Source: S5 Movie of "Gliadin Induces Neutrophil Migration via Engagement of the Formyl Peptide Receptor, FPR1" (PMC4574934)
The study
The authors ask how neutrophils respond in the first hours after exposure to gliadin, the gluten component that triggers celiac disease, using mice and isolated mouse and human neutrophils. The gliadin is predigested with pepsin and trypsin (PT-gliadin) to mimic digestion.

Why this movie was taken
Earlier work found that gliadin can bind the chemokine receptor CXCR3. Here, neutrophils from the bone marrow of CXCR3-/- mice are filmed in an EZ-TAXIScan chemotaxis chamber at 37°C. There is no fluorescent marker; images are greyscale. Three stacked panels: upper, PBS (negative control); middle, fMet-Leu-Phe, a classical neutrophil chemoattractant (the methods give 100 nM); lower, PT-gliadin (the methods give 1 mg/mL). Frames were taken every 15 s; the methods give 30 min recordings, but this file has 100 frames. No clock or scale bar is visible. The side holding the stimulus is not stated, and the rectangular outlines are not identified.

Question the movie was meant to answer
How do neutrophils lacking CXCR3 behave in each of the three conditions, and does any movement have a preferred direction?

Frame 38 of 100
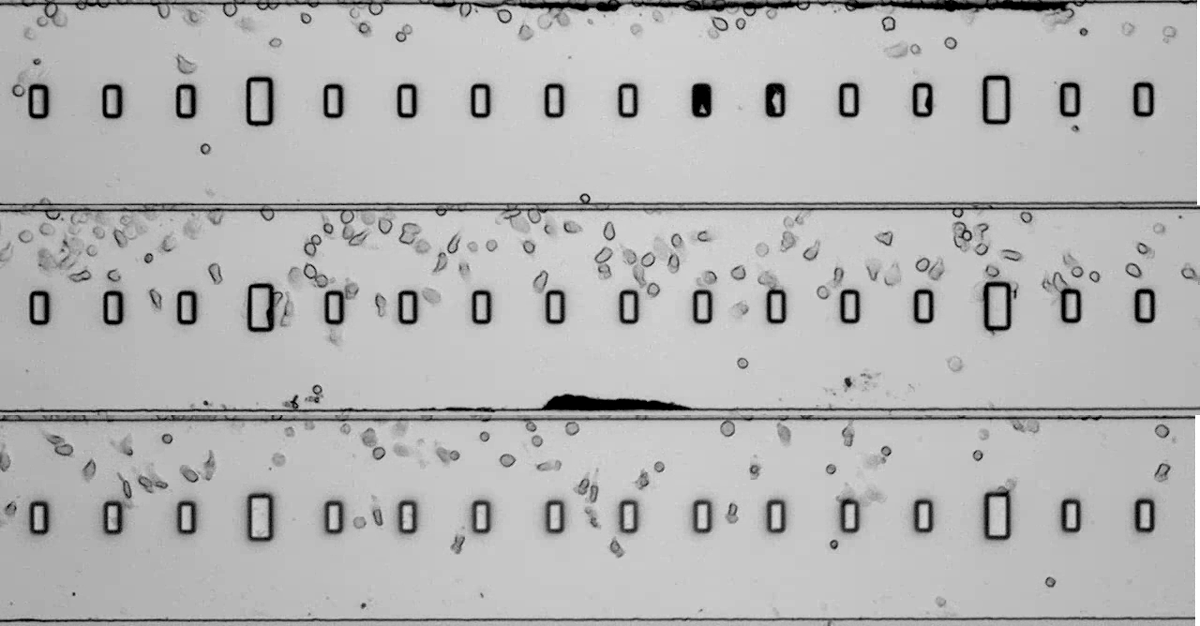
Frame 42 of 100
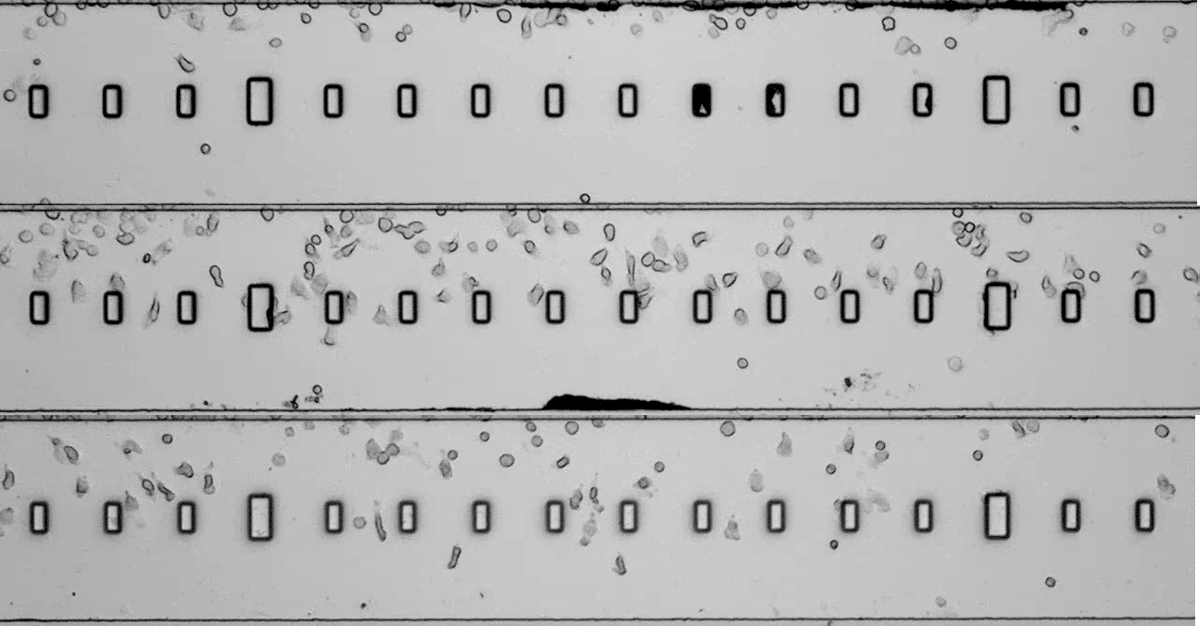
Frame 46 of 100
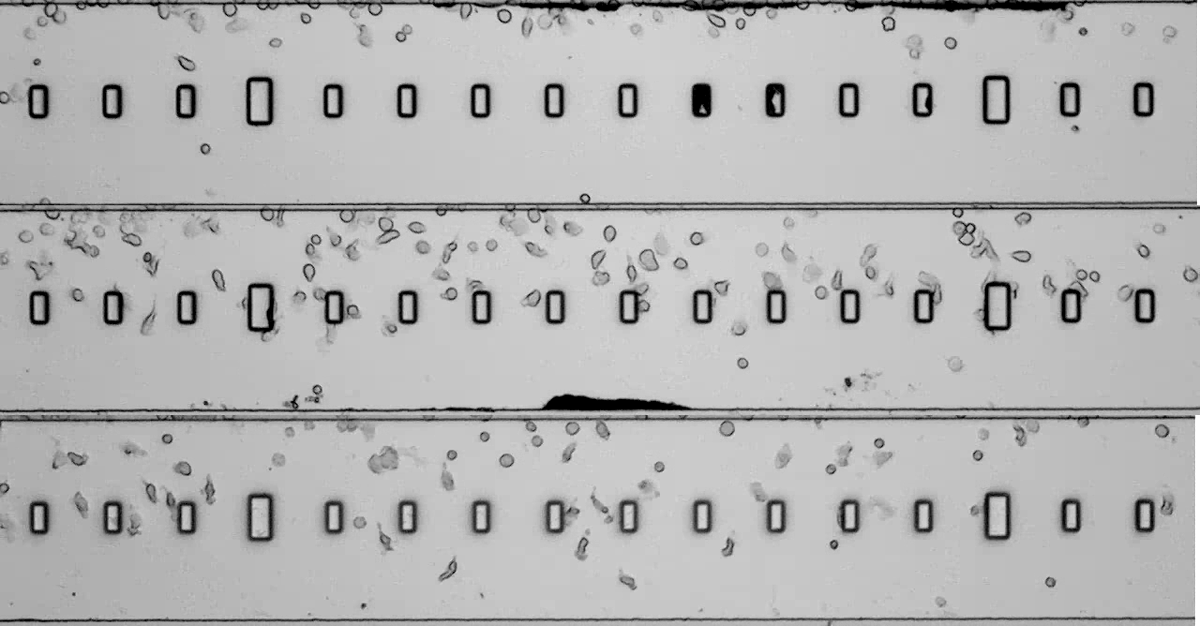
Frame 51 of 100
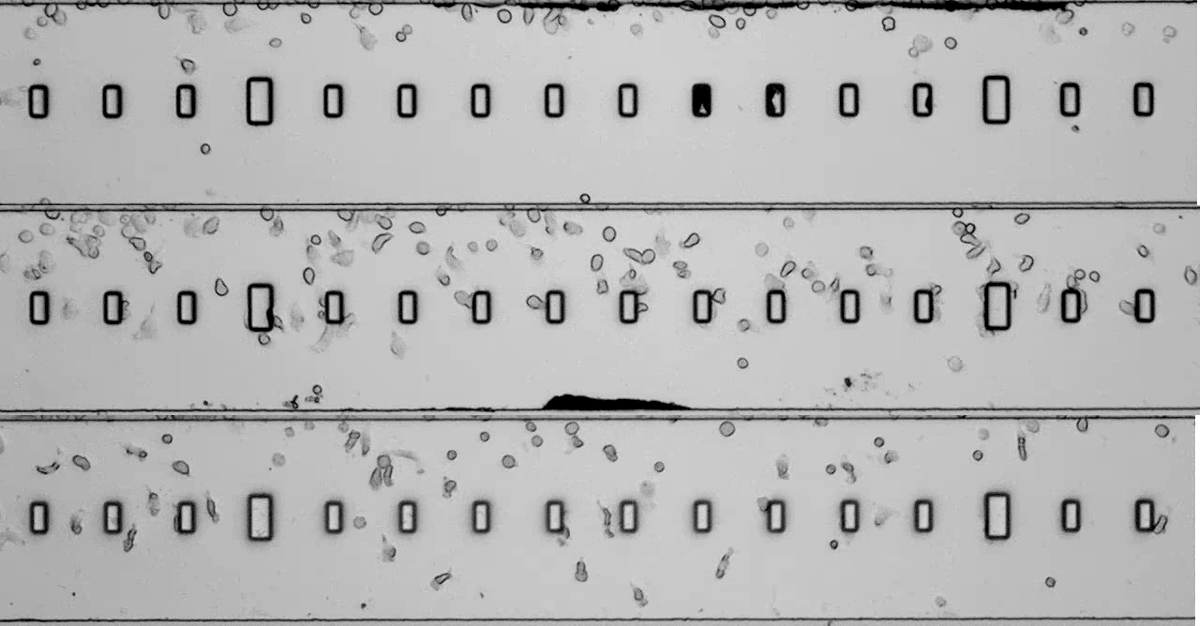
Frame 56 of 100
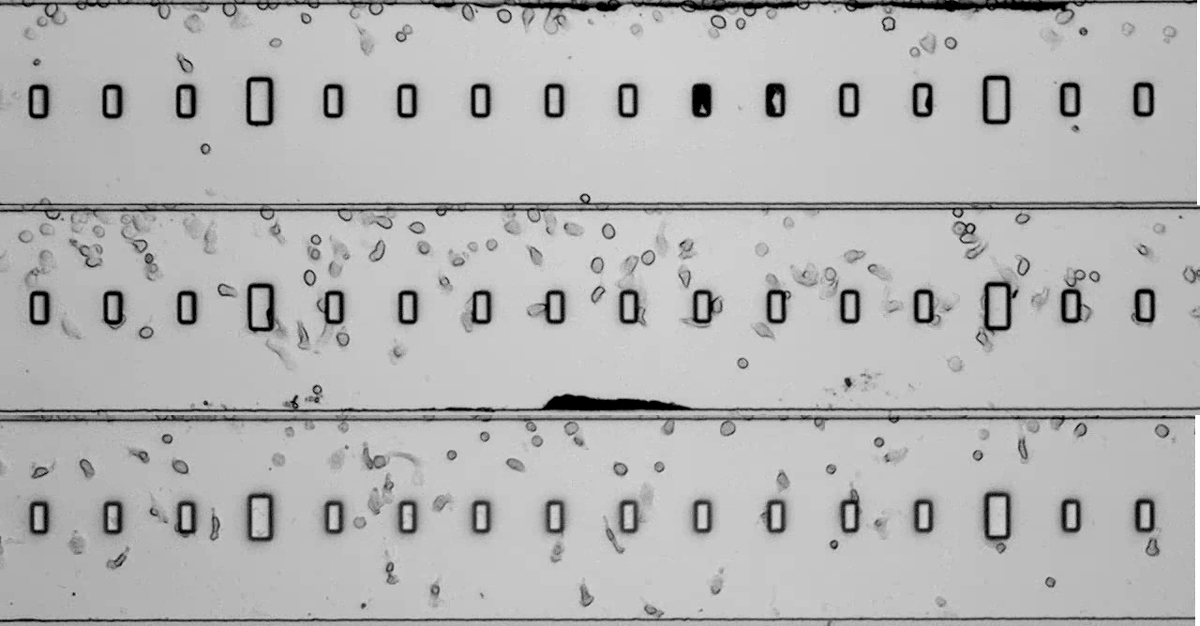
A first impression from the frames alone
Several responders gather on one inert round cell before dispersing inward: a possible transient micro-swarm. Frames: from about 40 to 49, at least three gliadin-exposed cells converge on one non-moving round cell and flatten there into a common pale patch. Around 51-56 they polarise nearly together and leave inward. Other cells then come close to the same spot. Known: damaged or dying neutrophils can seed swarms through LTB4 and other signals. Inference: the inert cell may be a local signal source or an adhesive obstacle that briefly competes with the long-range cue. The near-synchronous departure is the unusual part.

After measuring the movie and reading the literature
Migrating neutrophils briefly jam against a passive cell
Once in this movie, three neutrophils heading towards gliadin ran into the same passive round cell at about the same time, shoved it a short way and moved on; nothing measured shows that the round cell called them in, though a weak signal cannot be excluded.

The needed causal tests (death dye, beads, LTB4 blockade) cannot be run here, so why the cells met is untested. What is seen is a single gathering: of 12 inert sites near the gliadin panel's starting edge, only this one reached a three-cell level of crowding; in the wild-type mouse gliadin panel none of 6 did.

Between frames 38 and 45 three migrating neutrophils reach one passive round cell: one almost straight down, one sliding in from the right, one dropping from above. At 46-47 the outlines blend into a pale patch, probably because flattened cells touch or overlap (inference). Two cells then elongate and leave inward together. The third goes off to the right with a long curved tail and clears the area only around frames 74-88. A fourth touches at 54-57 and leaves after about 62.

Two parts of the first description need correcting. The round cell is not stationary: it is shoved about 9 px down and 7 px right and ends 8 px below its start. And the joint departure concerns two of three cells. In this panel, 34% of 161 paired arrivals at random discs left within three frames of each other, so leaving together is not unusual.

Does the inert cell summon neighbours? Across 63 mobile tracks and 21-25 inert objects, cells 16-50 px away show no significant approach (p 0.14 and 0.11), contacts are not raised (14 against a median of 18), and local crowding at inert sites is not raised (p 0.27). The approach test would usually catch an added 0.4-0.6 px per frame. Against my reading: sideways drift towards inert objects is nominally raised (p 0.023, uncorrected; 0.05 without the focal cell), though not in S3 or fMLP; one arriving cell truly moved sideways; and no random disc gave three tracked arrivals within eight frames, a figure the tracker cannot compare fairly because it merges touching cells.

The best account (about 75%) is a meeting in a shared lane, with pushing and probably brief adhesion. Engulfment is unlikely because the ring returns and stays to the end. A weak signal from the round cell remains at about 10%. The human movie has too few inert cells to test.

The paper uses this movie only to say that CXCR3-deficient cells respond like wild type; no passage or viewed figure treats the event. Rounded pioneers at swarm centres and short-lived clusters are already described (PMC8298094), as is leaving clusters for end-target signals (PMC9038224). One encounter without measured attraction adds little.

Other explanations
1. Signal-seeded micro-swarm (LTB4 or damage signals from the inert cell), about 10%. For: three arrivals in about 6 frames, B's sideways path, nominal lateral bias, 1 of 12 sites. Against: no significant radial approach, no excess contacts, no repeat in S3, no growth, no regathering although the round cell stays to frame 100. A pull under about 0.4 px/frame is not excluded.
2. Following of a lane or mutual attraction among the mobile cells, about 9%. For: tracks seem to merge near x 380 and 600. Not tested separately; posts and source unevenness could do it.
3. Attempted engulfment of a dying cell, about 5%. For: its outline is lost at 46-49. Against: it is never taken up and its ring returns by about 53-60. No death dye.
4. Pure optical or compression artefact, about 1%: cells are followed continuously and the round cell is displaced.

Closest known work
Nearest opened: PMC8298094 (passages). In zebrafish wounds a rounded, non-motile pioneer neutrophil becomes the focus of a swarm, and short-lived clusters (<1 h) form and dissolve. Same: round immobile cell, transient gathering. Different: tracked migration towards the pioneer there; here one event, about three cells, no measured attraction. What is left as new: only that such a jam occurred once in a gliadin gradient with CXCR3-/- cells.
PMC9038224 (review, passages): transient swarms, exit from clusters, end-target attractants overriding swarm signals. Same idea as competing cues; no swarm signal is shown here.
Openings only: PMC7372224 (swarms need LTB4 and connexin alarm signals); PMC5342050 (fMLP overrides IL-8 and LTB4); PMC4965216 (CD13 homotypic aggregation).
No paper found describing migrating neutrophils pushing an inert neutrophil in this chamber.

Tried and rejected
First inert-cell list missed dark-rimmed cells, including the focal one; mask corrected and test repeated. The tracker merges touching cells and counts one contact at the focal site, so a linking-independent area measure was added; its triple-arrival null (0 of 3,000) is reported but cannot be compared with the focal event. The fMLP random-spot contact rate in a check sampled heights outside its panel and was discarded. The 7% chance of three or more contacts at a random spot spans the whole movie, not a short window, so it is no longer used as support. Inert objects include some pale spread or late-arresting cells, such as (87,467), which moved until about frame 60. First views were cropped below the event.

